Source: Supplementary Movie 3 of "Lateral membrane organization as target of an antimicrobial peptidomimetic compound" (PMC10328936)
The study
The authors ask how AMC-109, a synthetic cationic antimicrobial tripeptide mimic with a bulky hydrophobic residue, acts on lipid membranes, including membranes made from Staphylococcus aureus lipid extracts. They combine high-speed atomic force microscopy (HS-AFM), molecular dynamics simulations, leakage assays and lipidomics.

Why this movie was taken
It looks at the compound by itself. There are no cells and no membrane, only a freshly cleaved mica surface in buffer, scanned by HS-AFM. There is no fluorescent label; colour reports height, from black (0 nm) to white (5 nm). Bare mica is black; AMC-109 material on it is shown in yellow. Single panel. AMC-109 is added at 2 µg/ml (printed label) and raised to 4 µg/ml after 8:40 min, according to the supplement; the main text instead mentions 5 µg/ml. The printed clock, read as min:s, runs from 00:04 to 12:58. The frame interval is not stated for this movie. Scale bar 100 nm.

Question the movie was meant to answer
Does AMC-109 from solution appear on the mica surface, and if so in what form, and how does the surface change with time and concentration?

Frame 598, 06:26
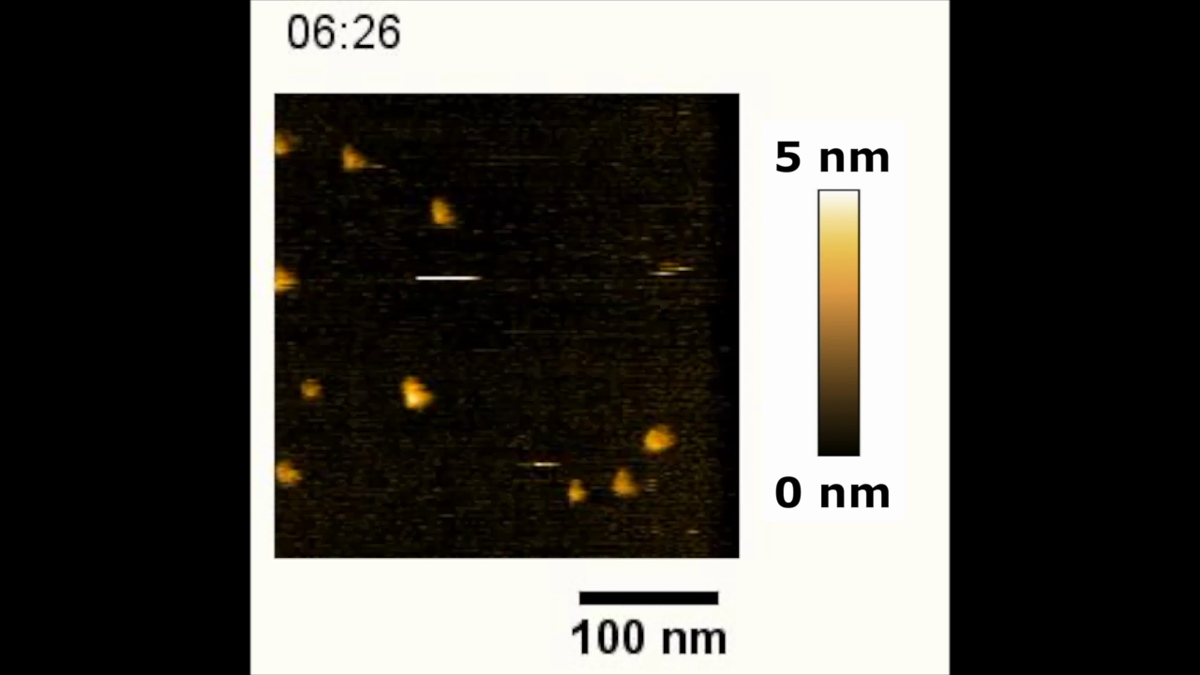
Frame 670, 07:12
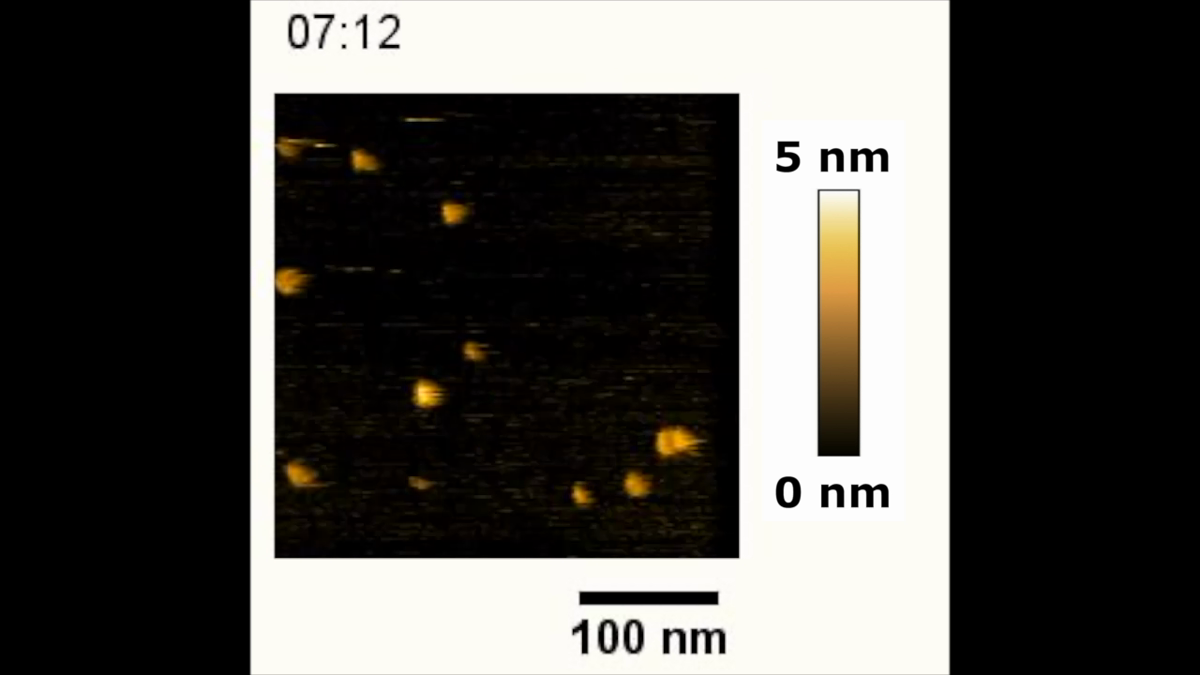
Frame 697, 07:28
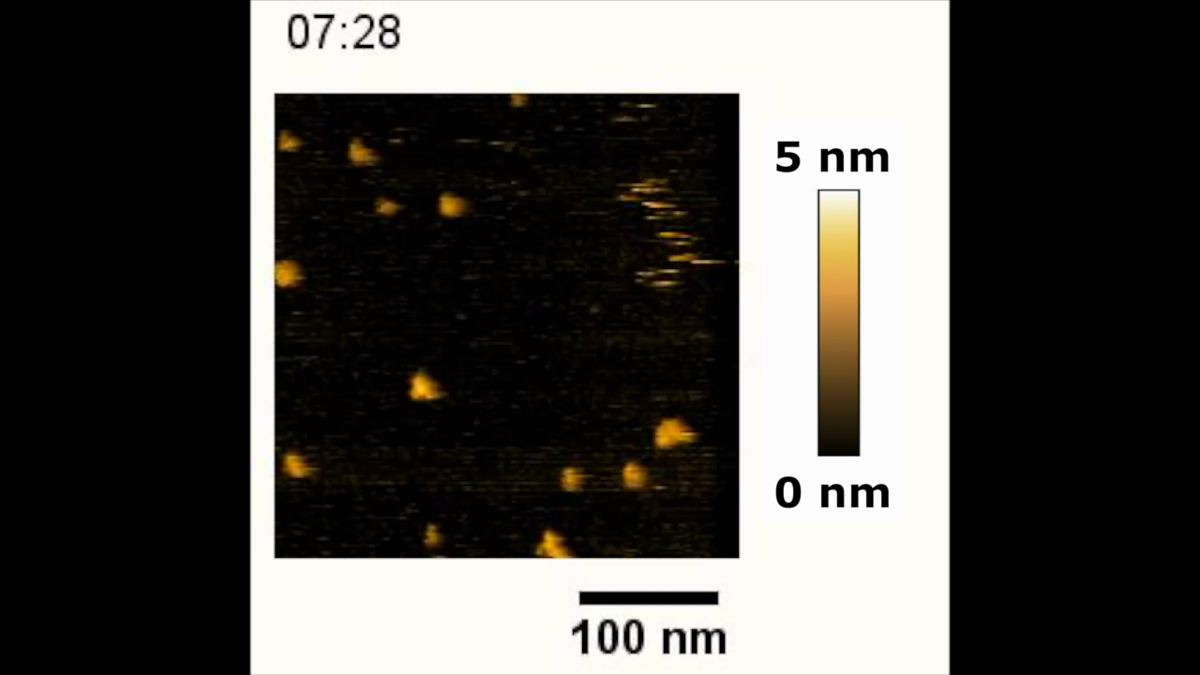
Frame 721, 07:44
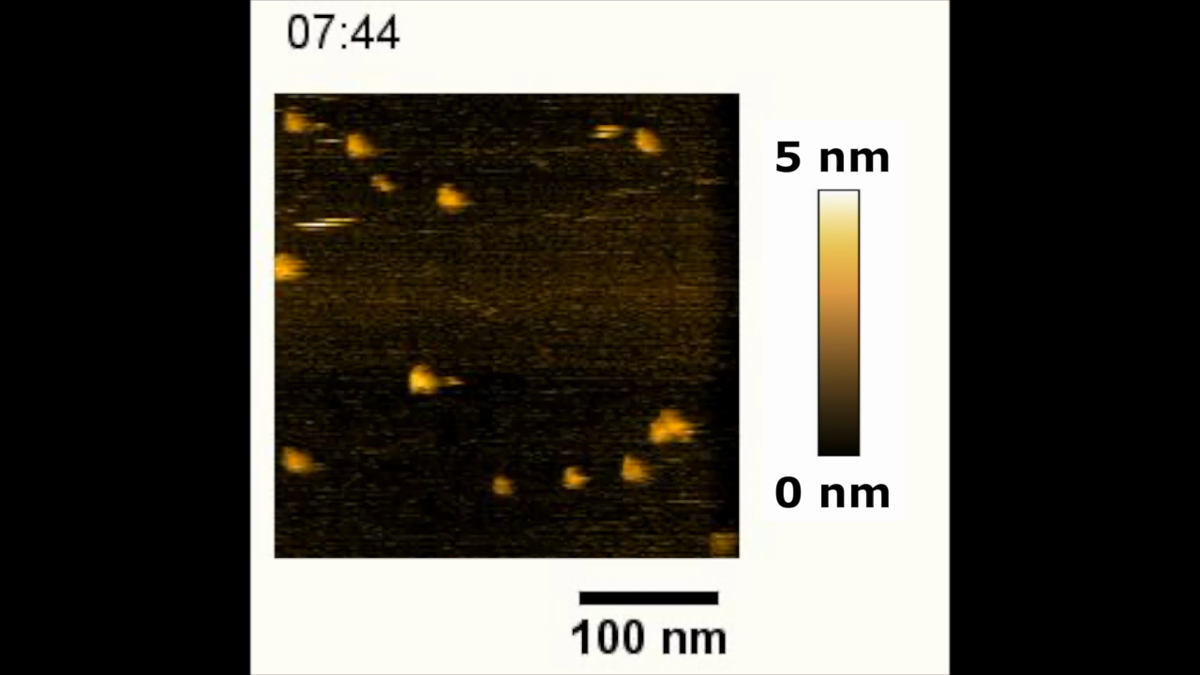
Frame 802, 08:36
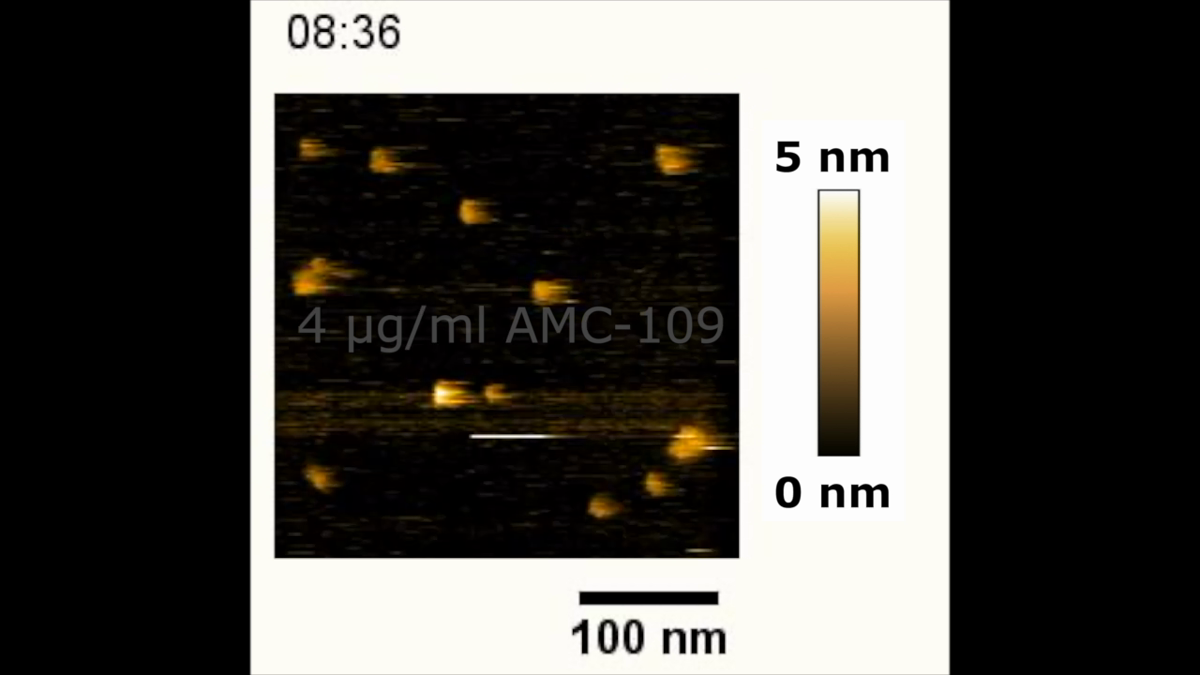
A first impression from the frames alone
Early tall assemblies stay embedded in the finished layer and do not flatten into it. Seen: the body that enlarged at 06:20 can be followed in place after the dose step and through island growth, and it is still a local height maximum at 12:58. Two other tall spots, recognisable by about 09:16 and 09:40, also persist. The three keep nearly constant spacing while the common drift moves them together, so they are fixed objects and not noise. The surrounding material becomes a layer about 2-3 nm thick. Inference: some AMC-109 assemblies are kinetically trapped in a thicker or differently packed form that does not exchange or spread even when incorporated, so the layer keeps a memory of its earliest particles. The notes stress that tall material on the layer is lost. These spots show that tall material seated on mica behaves differently from tall material landing on the layer.

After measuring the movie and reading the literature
A few tall spots persist in the layer
As particles of an antimicrobial compound coat a bare mineral surface, five spots in one recording stay about 1.0-1.4 nanometres taller than the coating until the end, but only one of them was already tall before the dose was raised and at least one other lost height on the way.

What could not be tested comes first. There is no second recording of this experiment, no scan before the compound was added, no scan at lower tip force, and nothing that identifies the material. Trapping, packing and lack of molecular exchange are therefore untested.

What is seen is modest but real. AMC-109 lands on mica as globules that, after more compound is added, widen and join into a nearly closed layer. Heights were decoded and scans registered. All three named spots (3 of 3) are still taller than their surroundings at the end, by 1.2-1.4 nm, against 0.25 nm for random local maxima. The registered average shows them and two more. An independent search follows A, B and C to frames 1186-1198, though not to the very last scan.

The claim that they do not flatten needs narrowing. A and B held their height until about frame 1190. C lost about 0.9 nm earlier while its local layer stayed constant, and in the last scans A and C fell more than the layer did. Their spacing is roughly, not perfectly, constant.

The claim that they are early assemblies holds for 1 of 5. A was an ordinary 2.3 nm body until it rose to 3.8 nm within one 2-s scan. A small mobile body was beside it, but was still visible afterwards, so its fusion with A is not shown. B became tall after the dose step, partly during unusable scans. C landed already tall near frame 892; D and E settled later. The layer thus does not keep a general memory of its first particles.

My best reading is that a few sites gained a second aggregate or received a larger one and had not levelled out when the movie ended. An impurity particle is not excluded. Selection matters: the tall-patch search lists 35 runs of three or more scans starting at frame 826 or later (fragments included), and most end early. Whether those patches sank, left, or dropped below threshold was not separated. Tall bodies on bare mica also left.

The paper plots tall bodies in the Fig. 3e histogram and mean layer height in Fig. S6, and reports aggregates collapsing into the layer in Fig. S7, but follows no single spot. Fig. S6 gives a second dose of 40 µg/ml for what looks like the same recording, ten times the movie label. Incomplete levelling is familiar from vesicle deposition.

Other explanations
1) Impurity or hard particle delivered with the compound: explains fixed tall points. Against: A and B were ordinary-height bodies before their rise. First scans show no such bodies, but the label hides part of the field, the field drifts and there is no pre-addition scan. About 0.25.
2) Differently packed, truly arrested AMC-109 that does not exchange: fits the plateau of A and B, not C's loss; no test possible from height. About 0.15.
3) Slow ordinary levelling, not yet complete, with survivorship: fits C's fall and the late falls of A and C; does not fit A and B holding height for minutes. About 0.1 alone, and a likely contributor.
4) Noise, object swap or display artefact: rejected for A-C by the averages and random-maximum control. Below 0.03. The late common fall may include a shift of the zero level, because few bare pixels remain.
5) Tip convolution affects width and volume, so the 1.76-fold volume step is not a molecule count.

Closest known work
PMC10328936 (source, opened): nearest; same recording, height distribution and mean layer thinning, and aggregates collapsing into the layer (Fig. S7). Left as new: following individual tall spots, their origin and their height against the local layer. PMC2672037 (opened, passages): vesicles adsorb, fuse and rupture into a bilayer, a larger vesicle imaged beside bilayer patches; same kind of incomplete levelling, different material and substrate, snapshots. PMC4324961 (opened, passages): HS-AFM of cytochrome c adsorbing to full coverage without multilayers; no persistent tall bodies in those passages. PMC7725780 came up in search; not opened.

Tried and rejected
Noise or object swap (rejected for A-C). 'Early tall assemblies' as a group (rejected: 1 of 5). 'Do not flatten' as a general statement (narrowed: C lost 0.9 nm). My first reading that the late fall is only a shared zero shift (withdrawn: A and C fell more than their layer). Tallness as the cause of A's poor spreading: A grew 258 to 344 nm2 over 832-916 while one neighbour grew 243 to 2840 nm2, but B was tall and spread, and at least two ordinary bodies also stayed small. 'Tall on mica behaves differently from tall on the layer': not tested with matched counts, and tall bodies on mica also left. Movies 2 and 6 as repeats: unsuitable.

